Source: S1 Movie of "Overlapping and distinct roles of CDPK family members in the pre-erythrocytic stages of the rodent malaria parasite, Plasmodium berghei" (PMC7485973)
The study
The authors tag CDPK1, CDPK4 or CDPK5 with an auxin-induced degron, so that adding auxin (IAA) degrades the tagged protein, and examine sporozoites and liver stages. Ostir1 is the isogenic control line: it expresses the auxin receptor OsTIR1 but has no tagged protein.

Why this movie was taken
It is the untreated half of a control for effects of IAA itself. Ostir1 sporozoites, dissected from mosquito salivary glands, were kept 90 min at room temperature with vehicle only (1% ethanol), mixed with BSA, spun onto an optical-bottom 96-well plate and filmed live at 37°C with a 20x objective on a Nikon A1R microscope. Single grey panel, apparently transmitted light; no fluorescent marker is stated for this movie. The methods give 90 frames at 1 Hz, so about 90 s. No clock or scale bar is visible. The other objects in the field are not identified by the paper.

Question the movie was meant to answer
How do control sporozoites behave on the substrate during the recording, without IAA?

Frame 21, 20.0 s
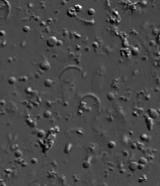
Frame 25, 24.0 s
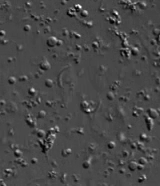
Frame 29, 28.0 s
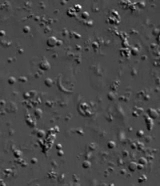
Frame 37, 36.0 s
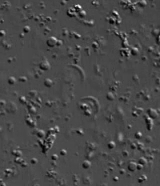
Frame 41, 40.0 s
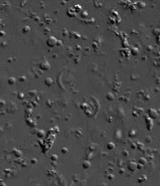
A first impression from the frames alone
Switch-like capture, hauling and loss of a bulky load at the presumed rear, with little change in lap rate. Seen: at 17-19 s and 56-59 s the clump stays at the same end of the arc as the cell goes round. At many other contacts (21-24, 28-47, 62-90 s) it stays behind. Notes put the cell at about two laps in 4-5 frames while loaded, no slower than when unloaded. Inference: hauling behaves as all-or-none, as if a threshold number of bonds must beat the clump's own grip on the substrate. Drag seems a minor part of what limits speed. Accumulation and shedding of rear adhesins, or simple stickiness, could both give this pattern.

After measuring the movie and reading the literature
Circling malaria parasite briefly hauls a debris clump
In one film, one circling malaria parasite moves a clump of debris on two occasions and on the second carries it at its probable trailing end for about three laps, with no lap-rate change large enough to detect, in line with parasites' known ability to carry beads to their rear.

What could not be tested comes first. The file samples a circling cell only every 0.3-0.45 lap, so travel between frames is unseen and direction is aliased. No beads, mutants or faster films exist here. Cause and mechanism are therefore untested.

What is seen: the lower sporozoite in S1 circles around a granular clump. The clump is nearly still in frames 28-49 (0.84 px per frame) but moves 6-7 px per frame on average in frames 14-22 and 53-62, while three neighbouring clumps hardly move. In frames 53-60 it lies on the clockwise-end side of the arc in 8 of 8 frames, over about three laps, with eye-set angles and also with the automatic ones. Frame 61 disagrees; frame 62 depends on the method. Over 53-62 the shuffle test gives p=0.0004, but the window was chosen after viewing, and the same test is also positive, at small amplitude and a mid-body phase, in two periods without hauling. In the first episode 3 of 3 frames (18-20) agree, too few to test (p=0.17).

The clockwise end is probably the rear. Counter-clockwise travel needs the lower speed and gives the two S1 cells similar linear speed, but this is inference. Even so, movement would be about 9-10 um per second at the stated 1 Hz (assumed scale), against 1-2 um/s on glass. The frame interval is doubtful, so times in seconds are too.

Lap rate shows no detectable change: 158+/-5 degrees per frame loaded, 159+/-8 before, 151+/-8 after. Limits are about 12%, and loaded angles were set by eye. The claim that drag is minor is thus compatible with the data, not shown.

'Switch-like' fails. Displacements form a continuum, there is intermediate jostling in 1-13 and 66-91, and the clump's appearance was already changing by frames 49-51. Gradual loosening from the plate would do as well as a bond threshold. A merely sticky tail would also fit.

Repeats: 0 of 1 testable other movies. In S2 the circled clump stays almost still; S3, S5 and S7 cannot show debris.

The source paper uses S1 only to count gliders; Fig 5 and S4 Fig plot percentages. Nearest known is PMC5464670: sporozoites pull trapped beads to their rear, less often as force rises. PMC12884444 already names mosquito debris as showing this flow. What is left as new is one natural example, one cell, with no large change in lap rate.

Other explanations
1. Passive stickiness or entanglement at the tail, no active capture (about 20% as sole cause). For: a sticky tail predicts the same pattern; the cell hits the clump every lap. Against: only the general knowledge that bound beads are moved rearward; not separable here.
2. Repeated knocking by the passing cell, no attachment (about 10% for 53-60, 30% for 14-22). For: motion between frames is unseen; jostling in 1-13 and 66-91; frame 61 off phase. Against: 8 of 8 frames at the same end.
3. Clockwise travel, load pushed at the front (about 5%). For: aliasing permits it. Against: needs faster motion and unequal speeds in the two cells.
4. Brownian motion, drift, focus (under 3%). Against: neighbouring clumps barely move.
5. All-or-none bond threshold (a mechanism claim on top of the above): not supported. Displacements are continuous, and patch correlation drops from about 0.75 to 0.4-0.6 in frames 49-51, before hauling, so gradual loosening of the clump's hold on the plate fits as well.

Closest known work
Nearest, PMC5464670 (opened): P. berghei sporozoites pull a trapped bead free and carry it to the rear; success about 70% at 70 pN, 35% at 130 pN, 20% at 190 pN. Same: load carried by the cell to its rear, probabilistic success under resistance. Differs: calibrated beads, force and flow measured; lap rate under a debris load not in the passages read. 
PMC12884444 (opened): says adhesin flow is seen when mosquito debris or beads attach; traction is greatest at the rear, where bonds must rupture; 1-2 um/s on glass. Same phenomenon in words; no debris-towing lap measurement in passages read. 
PMC3406075 (opened): TRAP cleavage-site mutants stick at their posterior end; candidate release mechanism, no load. 
PMC11631758 (opened): Toxoplasma actin flow; no debris towing in passages read. 
Quadt 2016 and Hegge 2012: seen only as references, not opened. 
LEFT AS NEW: one natural example of towing and loss, with no lap-rate change beyond about 12%.

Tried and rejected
First arc fit used wrong ring centres; replaced using the temporal standard-deviation map. The automatic fit of the lower cell in 1-18, and in 62, locked on to the clump; eye-set, unblinded angles were used in 17-26 and 53-65. Small coupling in 28-49 (0.38 px, 29 deg) and 66-91 (1.25 px, 11 deg) beats its shuffle null too, although no hauling is seen; its phase is mid-body, so I read it as cell body leaking into the clump region. This shows the shuffle test alone is not specific, and that the 53-62 result rests also on amplitude and phase. Upper-cell particle: hand-read positions go from 53 deg (frame 44) to -41 (50), back to 55-60 by 60-63, then to -148 (78), with back-slips, possibly two particles; not counted as a replicate. My earlier text gave four laps; narrowed to about three because frame 61 disagrees and 62 depends on the angle method. The statement that the load equals the turning radius in width was dropped as not properly measured. No tool call was left for a further test.

